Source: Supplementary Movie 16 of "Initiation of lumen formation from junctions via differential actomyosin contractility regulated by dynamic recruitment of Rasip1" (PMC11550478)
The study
The authors film endothelial cells in living, anaesthetised zebrafish embryos while the dorsal longitudinal anastomotic vessel (DLAV) forms. They ask how the apical (future luminal) membrane and the cell-cell junctions become and stay separate compartments, and what Rasip1, a regulator of Rho GTPases, does there.

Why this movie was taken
It is part of the description of where Rasip1 sits over time once apical compartments exist. Imaging starts at 32 hours post-fertilization; no mutation or drug is mentioned. Magenta is GFP-Rasip1 expressed in endothelial cells; green is mRuby2-UCHD, which marks F-actin (colours are assigned for display). Three panels show the same field: left, merge; middle, F-actin; right, Rasip1. Confocal microscopy, 40x water objective. The printed clock runs from 00:00 to 22:00, read here as min:s, about one distinct frame per minute. No scale bar is visible in the frames seen.

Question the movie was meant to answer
Does the distribution of Rasip1 change over time relative to the F-actin-marked cell outline, and if so, where and when?

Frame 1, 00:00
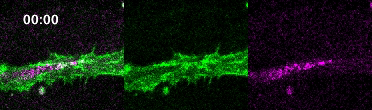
The endothelial cells here are building the DLAV, the vessel that runs along the dorsal side of the trunk where neighbouring sprouts meet and join. Where such cells touch, they form junctions, and between those junctions they set up an apical membrane that will line the lumen. For a continuous tube to form, apical membrane must expand and link up while junctional proteins stay at its borders. Rasip1 is known from other work to restrain RhoA-driven actomyosin contractility, through partners such as the RhoGAP Arhgap29, and to be needed for lumen formation. The movie asks whether GFP-Rasip1 stays put or redistributes relative to F-actin, reported by UCHD.

At this moment the cells are already polarized. Rasip1 occupies a speckled band inside the cord, broad at one end and tapering to a thin, bright tip partway along, beyond which it is barely above background. F-actin flanks the broad part, where Rasip1 dominates, but overlaps Rasip1 in the narrow part. The broad part is probably established apical membrane, and the taper either a narrow apical front or membrane close to a junction; without a junction marker I cannot separate these. Short actin-rich filopodia project from the basal surface, so the cells are still exploring their surroundings.

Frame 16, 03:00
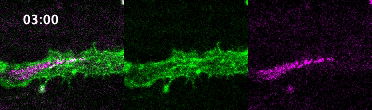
The endothelial cells keep Rasip1 in the same compartment over these three minutes while their F-actin rearranges around it. The Rasip1 tip advances little, if at all. The band changes from separate speckles to a more continuous strip in its narrow part, and signal at its broad end fades toward the edge of the field. Membrane-bound Rasip1 may be becoming more evenly spread along the apical surface, though a slight tilt or focus shift of the cord could also do this.

At the broad end, F-actin thins in the interior and gathers into a smoother rim along the bulging basal side. A low-actin, Rasip1-rich core would fit local relief of contractility, but the movie does not measure RhoA activity.

The basal surface stays active: an actin focus appears at the cord margin by 02:00 and persists, and a thin actin process now visibly links the cord to the round body beside it, which is therefore probably the swollen end of a protrusion.

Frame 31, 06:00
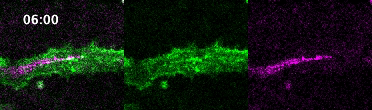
The endothelial cells draw their Rasip1 compartment into a thinner, more continuous line while its tip holds its position, so Rasip1 is becoming more confined but not advancing. The broad part of the band narrows progressively and the gaps toward the tip partly fill. Opposed apical membranes with little lumen between them, seen edge-on, would probably look like this, as would redistribution of Rasip1 within the membrane; a tilt of the cord remains possible. F-actin still overlaps Rasip1 near the tip, so the two have not separated there.

The basal surface turns quieter: most filopodia along the ventral margin shorten or disappear by 05:00, and the tall dorsal one becomes a stub, consistent with net actin disassembly or retraction. The link to the round body is faint at 04:00 and no longer visible at 05:00, yet the body barely moves, so the stalk has either broken or left the focal plane. The smooth actin rim I described at the broad end did not last, which weakens its link to local relief of contractility.

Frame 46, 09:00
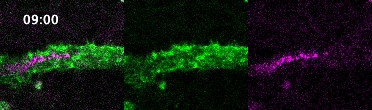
The endothelial cells now separate F-actin from Rasip1 more clearly. At 06:00 the two overlap along the narrow part of the band, but by 08:00 to 09:00 F-actin is concentrated toward the dorsal and ventral margins, and Rasip1 runs through a dimmer core with much less overlap. This fits an apical domain losing cortical actin, perhaps through Rasip1-dependent restraint of RhoA, though a shift in focal plane could contribute and cause is not tested here.

The Rasip1 strip breaks into beads from 07:00, so the continuity I described at 06:00 was transient. Its bright tip pulls back slightly, leaving a faint isolated spot ahead. Rasip1 is probably clustering in small membrane patches or vesicles, and the apical compartment is not yet advancing.

F-actin also fades at the broad end, leaving a sharper step to the actin-rich stretch, possibly a cell border. The dorsal filopodium re-extends at 07:00, then shortens, so the basal surface still probes intermittently.

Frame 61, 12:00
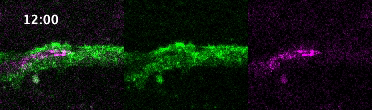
The endothelial cells gather Rasip1 at the leading end of its compartment while F-actin builds up just ahead of it. A dense actin patch appears against the Rasip1 tip at 10:00, then spreads by 11:00 into a band across the cord that is still present, though weaker, at 12:00. The patch is probably a junction or cell border capping the apical compartment; a brief actomyosin pulse there is also possible, and neither junctions nor myosin are marked.

Rasip1 fills part of the way back toward the isolated spot by 11:00, then its bright tip recedes again by 12:00. Relative to the round body, which drifts with the cord, the tip never regains its 06:00 position, so a net retreat has begun. By 12:00 the signal is strongest near the tip, where it resolves into two short parallel lines, while the broad end dims and partly drifts out of the field. The lines could be the two borders of the apical compartment, where a junctional ring would run, or opposed apical membranes around a slit-like lumen. In fixed embryos Rasip1 is apical at 32 hours and also junctional by 36 hours (PMC8380458). F-actin is no brighter along the lines than beside them, so nothing here identifies them as junctions.

F-actin also thickens along the dorsal margin over the tip, keeping Rasip1 mostly in a dimmer core. The ventral actin focus is lost by 12:00.

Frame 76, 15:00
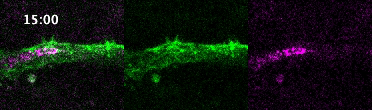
The endothelial cells withdraw the leading end of their Rasip1 compartment as they lose the actin cap ahead of it. The cap shrinks to a compact patch touching the Rasip1 tip at 13:00 and is gone by 14:00, so a transient actin pulse now seems likelier than the stable junctional cap I favoured, though a focus shift could hide a junction.

The bright tip moves back, mostly between 14:00 and 15:00, and leaves a faint tail ahead. About two thirds of this displacement exceeds the drift of the round body, so the retreat is more than movement of the whole cord. At the same time Rasip1 brightens in the stretch just behind the old tip, as if material were being gathered there. Paired, beaded rows with darker gaps remain, though less cleanly split than at 12:00. They keep both readings open, borders of the compartment or opposed apical membranes, and no open lumen is resolved.

From 14:00, F-actin sharpens along the dorsal margin beyond the tip while the ventral side dims. Filopodia re-form above the Rasip1 tip, and a new actin focus appears farther along at 15:00, probably protrusive assembly. Rasip1 shows no matching enrichment there, so it remains with the inner compartment.

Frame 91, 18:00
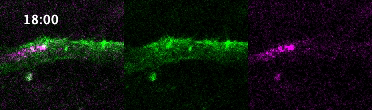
The endothelial cells go on pulling back the leading end of their Rasip1 compartment, about as fast as in the previous three minutes, and Rasip1 and F-actin come together again at that end. A small actin spot inside the cord, ahead of the tip, serves as a landmark that keeps a nearly constant distance from the round body. The gap from tip to spot widens by almost half from 15:00 to 18:00, so the retreat exceeds the cord's shared drift. Rasip1 probably leaves the tip membrane, or the narrow apical front itself shortens; a tilt out of focus could also contribute.

The paired rows merge into a compact, bright tip with a thinner strip behind it, which weakens my case for a slit-like lumen, although opposed membranes could have come together. F-actin gathers into a patch over the tip by 17:00 to 18:00 and overlaps it, reversing the separation seen around 09:00 to 14:00, although part of the contrast arises because actin beside the tip fades. Movement of Rasip1 onto an actin-rich border or junction would fit. In other DLAV recordings Rasip1 is recruited to sites of junctional constriction (PMC11564304), but junctions and contraction are not reported here.

Along the dorsal basal surface, the sharp actin line peaks around 16:00 and then weakens as the filopodia shorten, while the farther actin focus persists.

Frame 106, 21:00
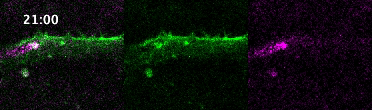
The endothelial cells condense the leading end of their Rasip1 compartment into a dense cluster, and its retreat largely stops. The gap to the actin spot ahead widens a little more by 19:00; after that the tip moves back mostly with the drift it shares with the spot and the round body. Rasip1 behind the tip stays granular and dimmer, with only a faint haze ahead of it.

The broad actin patch over the tip breaks up, and by 21:00 a compact focus lies directly on the Rasip1 cluster. Apical membrane folding or converging at its border with a junction would fit this overlap, as would a local vesicle pool, so Rasip1 and F-actin separate along the compartment's length but not at its end.

The dorsal basal cortex meanwhile turns into a sharp line as the far actin focus spreads along it, probably by cortical assembly or bundling, though a focus shift could sharpen it too. A slanted filopodium stands out at 20:00 and is mostly gone a minute later, while the one over the far focus persists.

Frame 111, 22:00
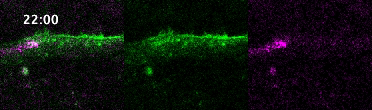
The endothelial cells keep Rasip1 clustered at the end of its compartment while the actin focus on that cluster disperses. The compact focus gives way to a diffuse, grainy actin mesh that still overlaps the cluster, so the overlap outlasts the focus. This remains compatible with an actin-rich border or junction there, but without a junction marker it is not proof. The Rasip1 tip holds its position, and the strip behind it thins. The actin spot I used as a landmark weakens after lasting several minutes, whereas the focus on the cluster was short-lived, so actin foci in this cord have very different lifetimes; a focus shift could contribute.

The dorsal basal cortex stays actin-rich and thickens in patches as its filopodia shorten, without recruiting visible Rasip1.

Over the whole movie, Rasip1 changes from a broad, speckled band with a long narrow front to a shorter strip ending in a dense cluster; the distance from the round body to the tip falls by about two thirds. Rasip1 overlaps F-actin in the narrow front at first, separates from it by 09:00 and overlaps it again at the retreating end from about 16:00. That sequence fits a shift of Rasip1 from apical membrane toward the compartment's boundary, but shortening of the apical compartment itself would look similar. The movie shows no clear lumen opening and cannot test what Rasip1 does.

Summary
In the forming DLAV, endothelial cells keep an inner, probably apical, compartment marked by Rasip1 inside an actin-rich outer cortex that bears filopodia. At 00:00 Rasip1 forms a broad, speckled band with a narrow tip that overlaps F-actin. By 06:00 the band is a thinner, nearly continuous line, and by 09:00 F-actin lies mainly toward the cord margins, leaving Rasip1 in a dimmer core. An actin band builds ahead of the tip at 10:00–12:00 and is gone by 14:00, without Rasip1 advancing. Rasip1 forms paired rows near the tip, clearest at 12:00 and still hinted at until 15:00; these may be the compartment's borders or opposed apical membranes. The tip withdraws, mostly between 12:00 and 18:00, and Rasip1 condenses into a dense terminal cluster that again overlaps F-actin from about 16:00. Meanwhile, the dorsal basal cortex becomes a sharp actin line and ventral actin fades. Rasip1 is known from other work to restrain RhoA through Arhgap29 (PMC8380458), which could keep the inner compartment low in actin, but this movie does not test that. No open lumen is resolved.

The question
Yes for redistribution, only partly for its meaning. Rasip1 at the leading end is slightly dimmer than the strip behind it at 00:00 but about twice as bright at 22:00. The tip's distance from the round body falls by about two thirds. The body and actin landmarks in the cord keep nearly constant spacing, so the retreat is real within the imaged plane. In the leading stretch, F-actin under Rasip1 is about twice that of the flanks at 00:00, below it at 09:00, similar at 10:00–14:00 and higher again at 16:00–22:00, the late rise partly because the flanks fade. Rasip1 never visibly accumulates at the dorsal cortex or filopodia. The authors caption this movie as relocation of Rasip1 from apical domains to the boundary (junctions), and fixed embryos show apical Rasip1 at 32 hours and junctional Rasip1 by 36 hours (PMC8380458). The late clustering and overlap fit that reading, but without junction or apical markers, and with possible tilt, this movie alone cannot identify the end cluster as junctional. Some loss of the broad end is simply drift out of the field.

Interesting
First, Rasip1 enrichment travels backward: a stretch far ahead of the round body peaks near 11:00, the next near 15:00 and the nearest at 19:00–20:00, each followed by loss in the stretches the tip has left. Rasip1 may be gathering at a boundary that itself retracts, or clustering in vesicles. I am fairly sure of the change, unsure of its cause. Volumetric imaging with an apical marker such as podocalyxin, plus a junction marker, would separate these from tilt.

Second, F-actin assembles briefly ahead of the tip (10:00–13:00) and over it (17:00–21:00), with the second episode overlapping the retreat. In other wild-type DLAV recordings, myosin pulses accompany local junctional constriction, and Rasip1 is recruited to such sites (PMC11564304). The same could be happening here; my confidence is low, from one cord without a myosin reporter. A myosin or RhoA reporter, acute ROCK inhibition and *rasip1* mutants would test it.

Third, the basal cortex becomes asymmetric, with dorsal actin sharpening while ventral actin fades (mainly from 10:00). Ventral signal falls by roughly 40–50%, whereas the round body loses only about a fifth, so bleaching alone does not explain it. This could reflect polarized cortical assembly, but the cord may be tilting or leaving focus ventrally, so confidence is low. Full-depth stacks with a membrane marker would show whether ventral actin is truly lost.

